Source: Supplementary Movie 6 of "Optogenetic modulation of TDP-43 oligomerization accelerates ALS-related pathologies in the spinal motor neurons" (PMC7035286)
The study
TDP-43 is a mainly nuclear RNA-binding protein linked to the motor neuron disease ALS. The authors fused it to mRFP1 and CRY2olig, a plant protein module that clusters under blue light (opTDP-43), and test what light stimulation does to spinal motor neurons in living zebrafish.

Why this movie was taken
It is the whole-animal view of larvae after long blue LED illumination (48-120 h post-fertilization, unrestrained in a dish). The larva in focus is Tg[mnr2b-hs:EGFP-TDP43z] Tg[mnr2b-hs:opTDP-43h A315T], carrying human opTDP-43 with an ALS-linked mutation in spinal motor neurons. The other larva is a sibling with only Tg[mnr2b-hs:EGFP-TDP43z], given the same illumination. Single colour view that looks like ordinary transmitted light; no fluorescent marker is evident. Played at actual speed; exact age at filming, duration, scale and microscope are not stated, and no clock is printed.

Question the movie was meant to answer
How do the two larvae compare in posture, swimming, heartbeat and swim bladder after the same illumination?

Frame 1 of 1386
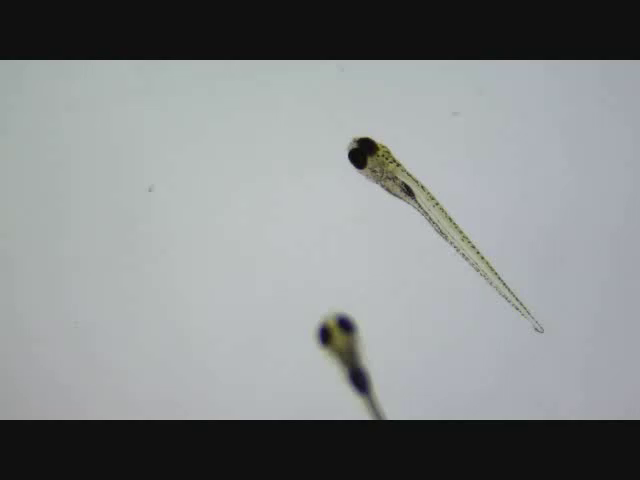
Two larval zebrafish are being compared as readouts of their spinal motor neurons. These neurons send axons from the spinal cord to the trunk muscle, where acetylcholine release drives the left-right bends of swimming. Balance also depends on the swim bladder, which larvae normally fill by swimming up and gulping air, so weak motor output could cost a larva its buoyancy as well. In the focused larva those neurons carry opTDP-43h A315T, whose CRY2olig module clusters under blue light; the sibling carries only EGFP-TDP43z. Since both had the same illumination, a difference would point to the opTDP-43 rather than to light alone, although neither clustering nor motor neurons can be seen here.

The opTDP-43 larva is rolled partly onto its side: its eyes overlap and its belly profile shows, while its trunk is straight and well formed. The small dark patch above its gut probably marks pigment over a poorly inflated swim bladder. The sibling holds itself dorsal side up, with eyes placed evenly on either side of the head and a large dark oval behind it, probably a gas-filled bladder. Its blur places it at another depth, perhaps higher in the water. One frame cannot reveal swimming or heartbeat.

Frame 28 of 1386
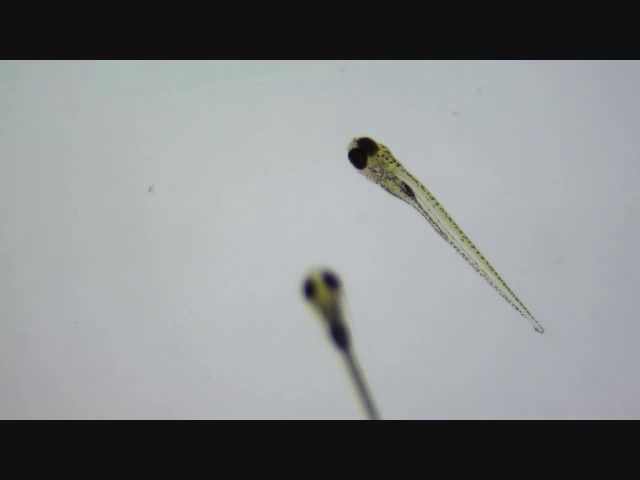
The sibling's spinal motor circuit produces a short burst of forward swimming. The fish hovers almost in place, creeping forward only slightly, then within the last five frames or fewer advances headfirst by roughly 15% of a body length, still dorsal side up. This start from near rest fits the beat-and-glide swimming known in zebrafish larvae: hindbrain commands switch on spinal rhythm circuits, motor neurons fire alternately on the left and right, and brief tail beats are followed by a glide. The tail beats themselves are not resolved here, and the trunk is already straight again, so this is probably the end of the bout or the glide. Illumination alone has therefore not abolished swimming in the sibling.

The opTDP-43 larva stays in place, tilted, with no visible trunk or tail bend, but it is alive: a small patch in its chest, between the eye and the gut, pulses about once every 12 frames, most likely its beating heart. Heart muscle paces itself, so it can keep beating even if spinal motor neurons fail. Resting larvae also pause this long, so the stillness does not yet show paralysis; motor neuron failure is only one possibility.

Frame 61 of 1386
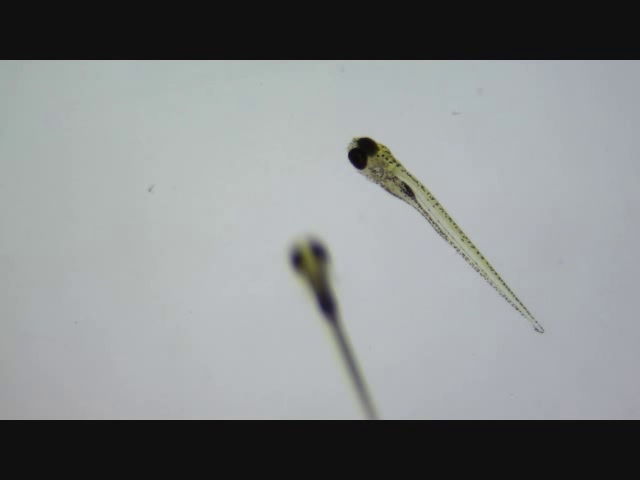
The sibling completes one beat-and-glide cycle and begins another. Its forward travel is greatest just after the previous frame, shrinks over the next dozen or so frames, and then almost stops, with the trunk straight and the back up. This decay supports the earlier reading of a glide: once the motor neurons stop driving the trunk muscle, water drag quickly brakes so small a body. The sibling then surges headfirst again in the last six frames or fewer, its head smeared by motion, so its spinal circuit has probably been recruited for a second bout. Repeated starts along a steady heading show that this illuminated fish can still generate swimming while keeping its balance.

The opTDP-43 larva makes no visible bend and does not drift, even as the sibling moves nearby. Staying so fixed, it is probably lying on the dish floor, as a poorly buoyant larva would. Its longer stillness fits lost motor output, but without a touch test, rest remains possible.

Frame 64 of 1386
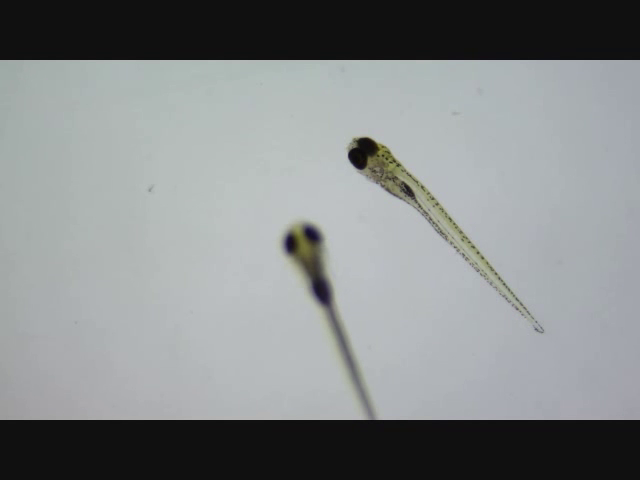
The sibling's second bout carries it a little farther headfirst, and its motor drive is probably already fading. The fish gains only a small fraction of a body length, nearly all of it in the first two frames. The eyes and the swim bladder region, smeared at the start, then sharpen as the head slows. A brief push followed by rapid slowing fits a few tail beats giving way to drag, as in the first bout. The rear of the tail lies outside the view, so the beats driving this surge cannot be seen or counted. Heading and dorsal-up posture hold through the surge, suggesting left and right motor output stay balanced, and the dark oval behind the head remains consistent with an inflated bladder.

The opTDP-43 larva shows no bend or change in tilt. So short an interval adds little to the case for paralysis.

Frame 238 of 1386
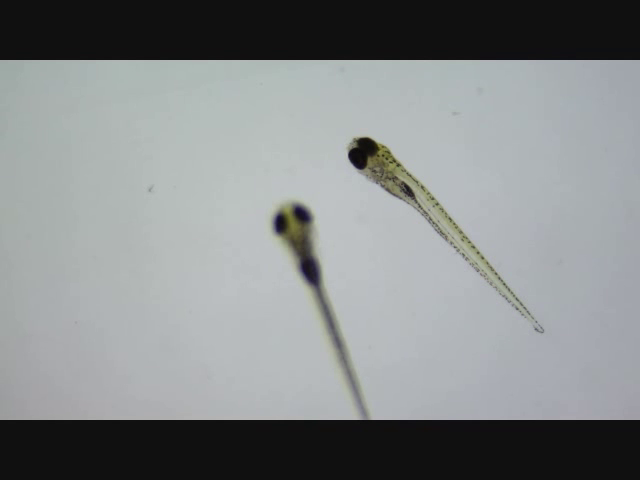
The sibling's swimming circuit falls quiet after the second bout, and the fish spends the interval hovering. It coasts headfirst by less than a tenth of a body length, fastest at the start, then slows to a creep with its trunk straight and no new surge. The early slowing fits drag ending a glide. The later creep could be passive drift or gentle pectoral fin sculling, as the fins are not resolved. Its back stays up without visible swimming bouts, consistent with vestibular balance control and a gas-filled bladder providing lift. Its head sharpens slightly while the other larva's focus is unchanged, so it may be sinking a little toward that larva's depth.

The opTDP-43 larva's chest keeps pulsing, about 13 times in this interval, yet it makes no bend, drift or correction of its roll. Larval zebrafish normally correct a roll with a slight body bend near the swim bladder, driven from the balance organs through brain and spinal cord, which works by setting buoyancy against gravity (PMC10006170). The uncorrected tilt therefore fits weak motor output, but a larva without gas in its bladder, resting on the floor, might fail to right itself even with working motor neurons. The sibling also pauses here, so stillness alone does not separate them.

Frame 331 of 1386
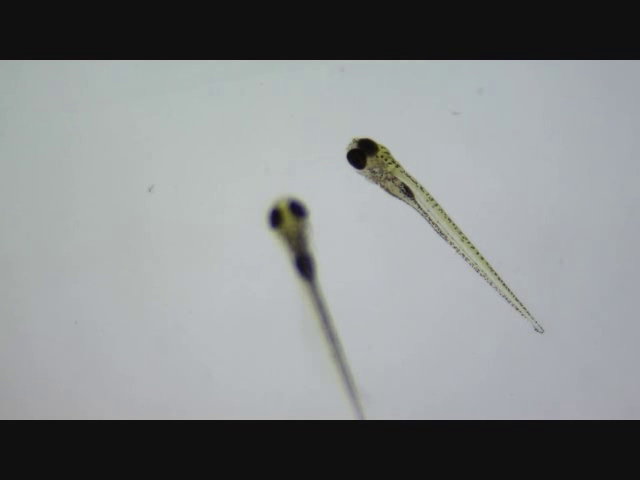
The opTDP-43 larva makes its first detectable movement just before the sibling starts another bout. In the last six frames its head and front trunk shift toward the belly side by about 0.4% of a body length, most of it within three frames, while the tail moves only about a fifth as far. The sibling's head and the background stay still as this begins, so neither a camera shift nor the sibling's swimming explains it. A weak contraction of trunk, fin, jaw or eye muscle is probable, although slipping against the dish floor is possible. Some motor output may therefore remain, but the twitch neither bends the trunk visibly nor rights the larva. Its chest pulses about seven times in this interval, and the patch above its gut has not enlarged, so there is no sign of bladder filling.

The sibling stays between swimming bouts for most of the interval, creeping headfirst by a few percent of its body length with its trunk straight and its back up. This slow movement has not died away as a glide should, which favours drift or gentle pectoral fin sculling over leftover momentum. In the current frame a faint smear lies along one side of its trunk behind the swim bladder. It may be a tail swing too fast to resolve, with motor neurons again driving the trunk muscle, but the head has not surged.

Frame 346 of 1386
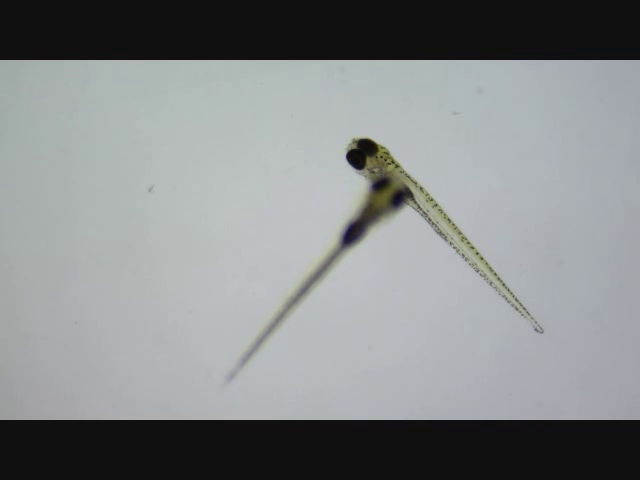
The sibling's spinal circuit switches from straight swimming to a turn. Within two frames its trunk curves strongly toward the opTDP-43 larva's side while its head swings that way. By three frames later it has turned roughly 60 degrees, surged forward and nearly straightened. It then creeps headfirst, back still up. Such a one-sided bend needs motor neurons on the turning side to contract that flank's muscle more strongly, probably on a hindbrain turning command. A routine turn or an escape is possible, as the trigger is unknown. The faint smear in the previous frame now looks like the start of this bend. The sibling's illuminated motor system can therefore steer as well as propel.

The opTDP-43 larva's slight shift toward its belly side continues by roughly another 0.2% of a body length as the sibling's blurred head arrives over its belly. The shift began before the turn, so the turn did not start it, but water pushed by the sibling may have added to it; the sibling is probably passing at another depth. The opTDP-43 larva shows no obvious bend or righting, although the lateral line can sense nearby water movement. That strengthens the contrast in swimming, but the stimulus strength is unknown.

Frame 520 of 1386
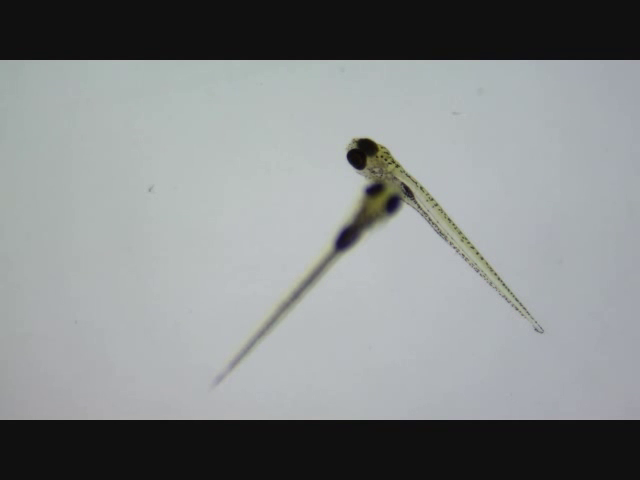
The sibling's spinal swimming circuit is quiet again after the turn, and the fish settles into a hover. Instead of continuing headfirst, it slips backward by a few percent of its body length and swings by only a degree or two. Most of this happens early, and then it barely moves. Its trunk stays straight throughout, so axial muscle is probably not driving the shift. Pectoral fins pushing backward to brake could do it, as could water recoiling after the turn, but neither is resolved. Its back stays up, so balance is held without visible swimming bouts.

The backward slip uncovers the patch above the opTDP-43 larva's gut. It is a narrow dark oval, far smaller than the sibling's bladder region, and looks the same size as before, which still fits poor inflation under pigment. The opTDP-43 larva stays rolled and does not bend, even with the sibling's head close by, so the contrast in posture persists. Both larvae are now nearly still, so this stretch adds little about paralysis.

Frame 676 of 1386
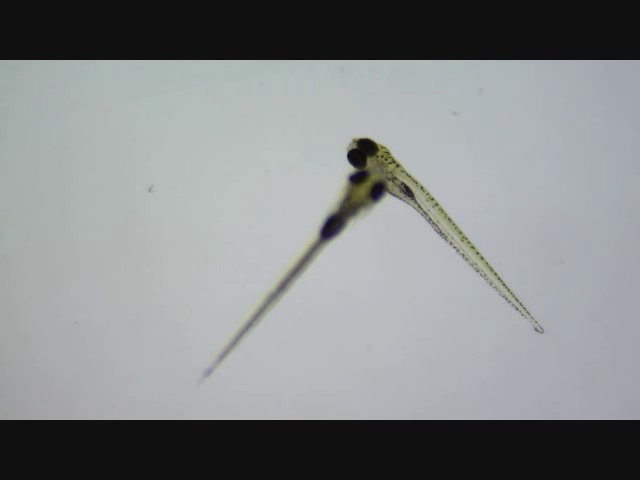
The sibling remains between swimming bouts while its body shifts slowly sideways, with its head edging from the opTDP-43 larva's belly toward that larva's head. The shift amounts to well under a tenth of a body length, builds gradually, and comes with only a degree or two of rotation. Axial muscle pushes a fish mainly along its own axis, so sideways movement with a straight trunk points to a gentle water current or uneven pectoral fin strokes, neither of which is resolved. Its back stays up, as vestibular control and an inflated bladder would allow. Its outline sharpens slightly, perhaps because it is sinking a little toward the other larva's depth.

The opTDP-43 larva neither drifts with the sibling nor bends or rights itself, which supports its resting on the dish floor. The narrow patch above its gut, now more fully exposed, remains small, so bladder filling is still not evident. The sibling's head slides over its chest, so its chest pulse is lost for most of this interval.

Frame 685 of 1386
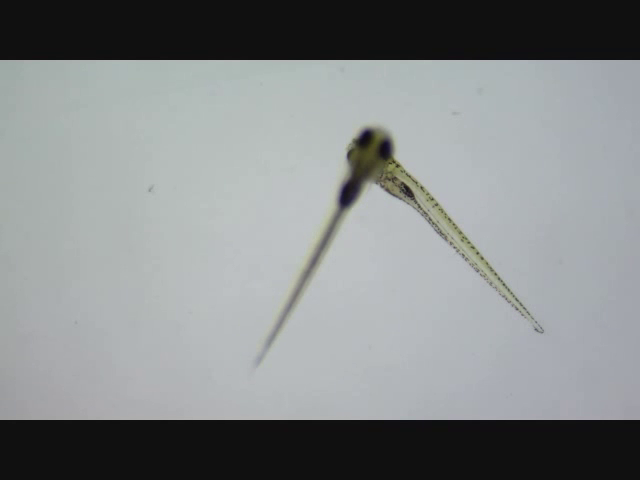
The sibling's spinal circuit fires another short bout, this time combining propulsion with a mild turn. The rear trunk and tail smear into a broad fan within three frames while the swim bladder region blurs much less. This gives the clearest sign yet of tail beating, as motor neurons drive trunk muscle too fast for the camera to resolve. The fish surges headfirst by nearly a fifth of a body length and swings roughly 10 to 15 degrees away from the other larva's tail. Its trunk is still slightly curved two frames later, then straight as the head slows. Slightly stronger drive on the turning side could explain the modest swing, compared with the sharp bend of the earlier turn. Its back stays up throughout.

The sibling's head now lies over the opTDP-43 larva's head without displacing it, again fitting different depths. The opTDP-43 larva still shows no bend or righting, even with beating so close, which adds to the motor contrast. But it does not prove paralysis, because the water disturbance reaching it is unknown.

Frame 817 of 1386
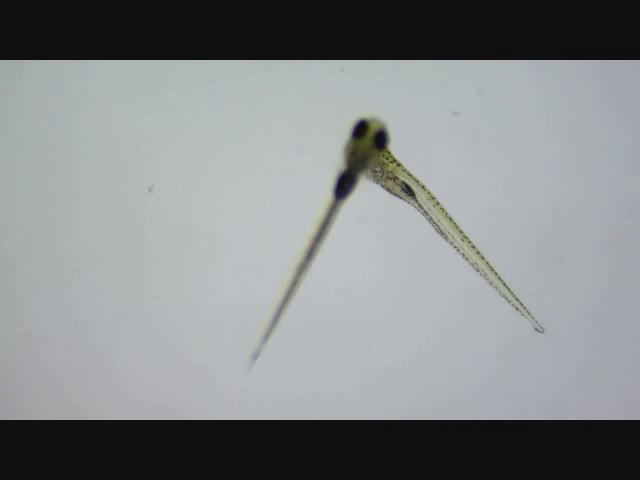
The sibling's spinal swimming circuit falls quiet again, and the bout ends in a glide followed by slow drift. The fish coasts headfirst by only a few percent of its body length, mostly early in the interval, as expected once drag slows an undriven body. It then edges slightly sideways toward the other larva's head, with its trunk straight and almost no rotation. As before, this could be gentle water movement or unresolved pectoral fin strokes. Its outline sharpens gradually, which fits slow sinking between bouts, with the bladder offsetting most but perhaps not all of its weight. Its back stays up.

The opTDP-43 larva makes a second tiny movement partway through this quiet spell, between frames 760 and 769. Its back and front trunk shift by about 0.3% of a body length, this time toward the back side, while its tail shifts much less. The sibling drifts on unchanged, so its swimming did not cause this. A weak muscle contraction is again probable, which argues against complete paralysis, yet no visible bend or righting follows and the narrow patch above its gut does not enlarge. Although the sibling's head covers most of its head, the edge of its chest still pulses, about ten times at roughly 13.5-frame intervals.

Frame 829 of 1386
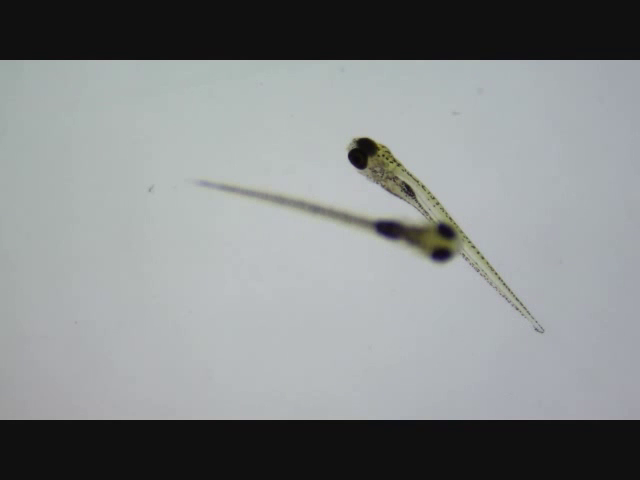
The sibling's spinal circuit ends its pause with a second sharp turn, again toward the opTDP-43 larva's tail. Within two frames its head swings by roughly 90 degrees around the swim bladder region, while its trunk bends into a C. Its head then appears to swing back slightly, leaving a net turn of about 75 degrees. Strong one-sided motor neuron drive could produce the C-bend, with opposite-flank contraction turning it into thrust. By four frames later it has surged about a fifth of a body length. It then slows sharply and straightens, back still up. Either a routine turn or an escape fits, since the trigger and fast timing are not resolved.

The opTDP-43 larva's head and chest are uncovered in the same rolled posture, with overlapping eyes and a small patch above its gut. Its trunk does not bend during this vigorous movement overhead, extending the contrast in motor output, although the strength of any stimulus remains unknown. Its chest is exposed again, and the interval holds about one pulse of it, so its heart still appears to beat.

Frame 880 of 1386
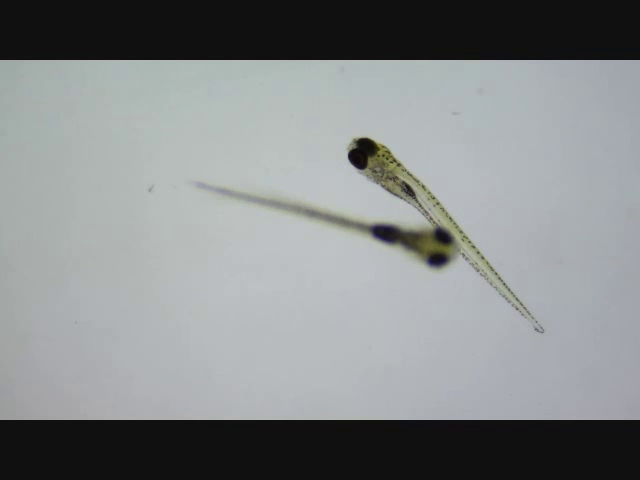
The sibling's spinal swimming circuit rests after the sharp turn, then appears to re-engage at the very end. The fish hardly coasts headfirst. Instead its head and bladder region slip a few percent of a body length sideways and slightly backward, mostly early, with only about a degree of rotation. Its trunk stays straight, so residual water movement or unresolved pectoral fin braking fits better than axial muscle. In the current frame the trunk behind the swim bladder loses its clean edge and smears to one side while the head stays comparatively sharp. Motor neurons are probably starting to bend the trunk again: a similar smear came just before the first sharp turn. No thrust or turn has followed yet. Its back stays up.

The opTDP-43 larva remains rolled, with no trunk bend or righting and no enlargement of the small patch above its gut. Its uncovered chest pulses about four times, at roughly 14-frame intervals, so its heart appears to keep a steady rhythm while its trunk stays idle.

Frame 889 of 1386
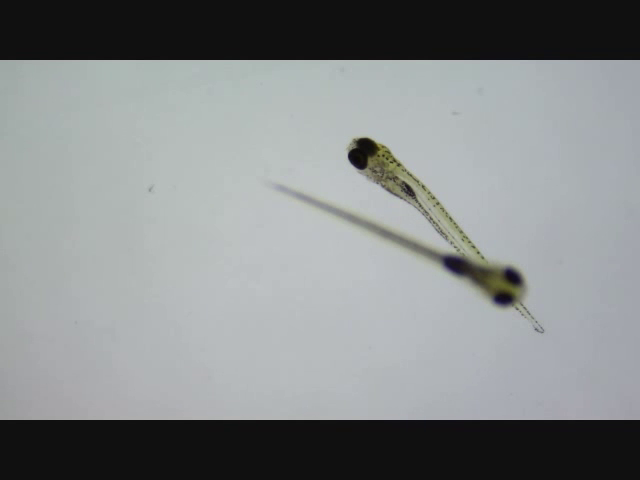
The sibling's spinal circuit fires another forward bout, again mixing thrust with a slight turn. Within three frames the tail tip smears into a small fan, too fast to resolve, while the fish surges headfirst by about a fifth of a body length. This supports reading the trunk smear in the previous frame as the start of the bout. Its heading swings by less than 10 degrees toward the opTDP-43 larva's tail tip, so left and right motor drive is probably almost balanced, unlike in the sharp turns. Two frames later the trunk is straight, and the fish coasts only a few percent of a body length more as drag brakes it. Its back stays up.

The sibling's head now crosses the opTDP-43 larva's rear trunk without displacing it, again fitting different depths. The opTDP-43 larva shows no visible bend or righting, and the patch above its gut stays small. That extends the contrast in swimming and posture, but paralysis remains unproven, and so short an interval holds less than one full cycle of its chest pulse.

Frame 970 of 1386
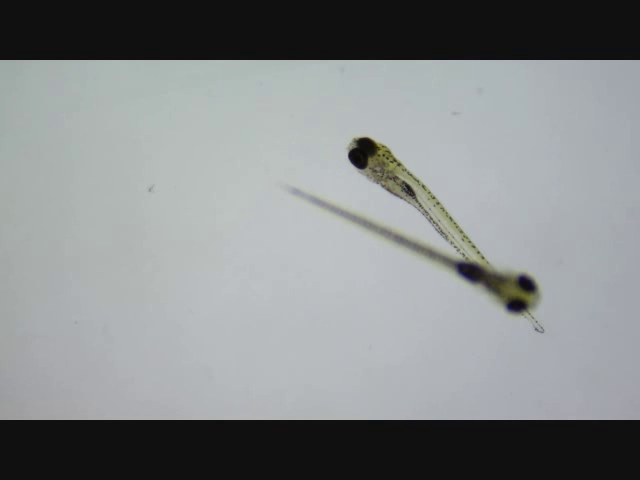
The sibling's spinal swimming circuit goes quiet after the forward bout, and the fish coasts to a near stop. It travels about 5% of its body length headfirst, roughly half of it in the first 14 frames and almost all by frame 929, then barely moves. This smooth decay, with the trunk straight and only about a degree of rotation, fits drag braking an undriven body. Unlike in some earlier pauses, almost no sideways or backward drift follows, so those shifts were probably not caused by a steady current. The sibling holds its back up while nearly still, and its eyes and bladder region sharpen slightly, as slow sinking toward the other larva's depth would explain.

The opTDP-43 larva stays rolled beneath it, with no enlargement of the small patch above its gut. Its head makes a third, smaller shift between frames 952 and 961, only about 0.1% of a body length, while the sibling is nearly still. This may be another weak contraction, though it is close to what can be detected, and it produces no visible trunk bend. Its chest pulses about six times, so the heart appears to beat steadily. With the sibling nearly still, posture and apparent bladder size separate the two better than movement does.

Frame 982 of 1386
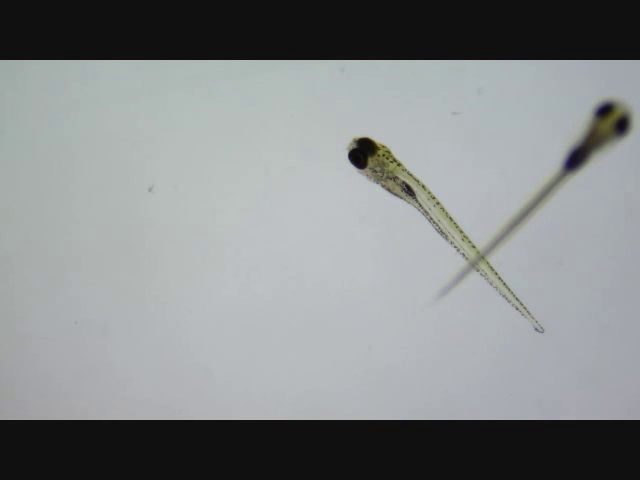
The sibling's spinal circuit breaks its rest with its most powerful manoeuvre so far, a sharp turn merged with a surge. Within two frames it has swung through nearly all of a roughly 70 degree turn, away from the opTDP-43 larva's tail tip, and has already moved about a third of a body length, its tail smeared into a broad fan. One flank's motor neurons probably fired strongly to turn it, before alternating beats drove it forward. This is the opposite direction to the previous sharp turn, so motor neurons on either side can dominate. Drag then slows the straightened fish, although it still coasts about 5% of a body length in the last four frames, back up. The abruptness makes an escape plausible, but the trigger and initial bend were not captured.

The opTDP-43 larva's whole tail is uncovered again, straight and in the same place. It shows no bend or righting despite this vigorous beating across its trunk, extending the motor contrast, though paralysis remains unproven.

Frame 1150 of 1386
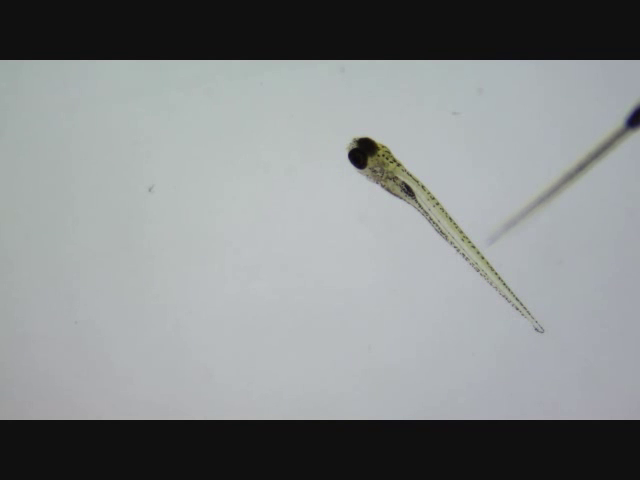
The sibling's spinal swimming circuit falls quiet after the powerful turn, and its momentum carries it through the longest glide so far. It travels more than a quarter of a body length headfirst, about half of that in the first 28 frames, then slows to a near stop with its trunk straight. Such a long, decaying coast fits drag braking a fish launched by unusually strong motor drive. Its heading swings gradually by a few degrees, perhaps through water movement or unresolved fin strokes. In the current frame its rear trunk and tail look smeared and slightly bowed, as before earlier bouts, so motor neurons may be firing again. Its head has left the view, so eye position no longer reports its balance.

The opTDP-43 larva stays rolled and straight as the sibling's tail slides clear, and the patch above its gut remains small. Its chest pulses about 13 times, once every 12 to 13 frames, so its stillness is not explained by a stopped heart. The posture contrast persists, but this quiet pause adds little on paralysis.

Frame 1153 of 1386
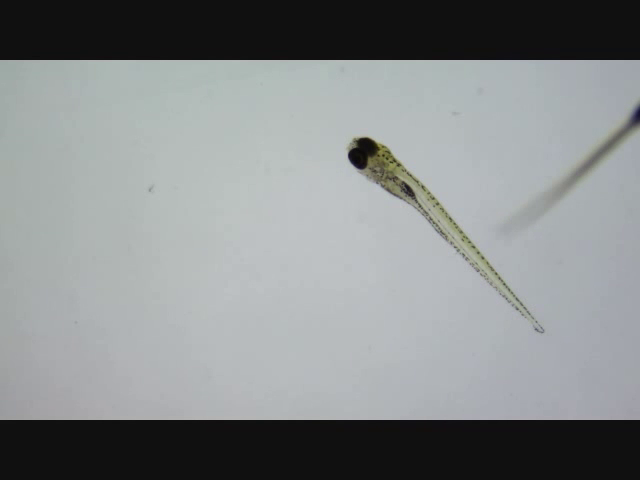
The sibling's spinal circuit fires another forward bout, which supports reading the slight bow in the previous frame as its start. Within three frames the tail smears into a fan that is widest at the tip and narrows toward the still fairly well-defined trunk, while the fish advances headfirst by less than a tenth of a body length. In zebrafish larvae, motor neurons fire in a head-to-tail wave, alternating between left and right, and the bend swings widest at the thin, flexible tail. The fan fits that pattern, although single beats are not resolved. The heading barely changes, so left and right drive is probably near balanced, unlike in the sharp turns. The sibling's bladder region is now leaving the view, and its head is already outside it.

The opTDP-43 larva shows no bend, drift or righting as the tail beats close to its trunk, and the patch above its gut stays small. So brief an interval adds little to the case for paralysis.

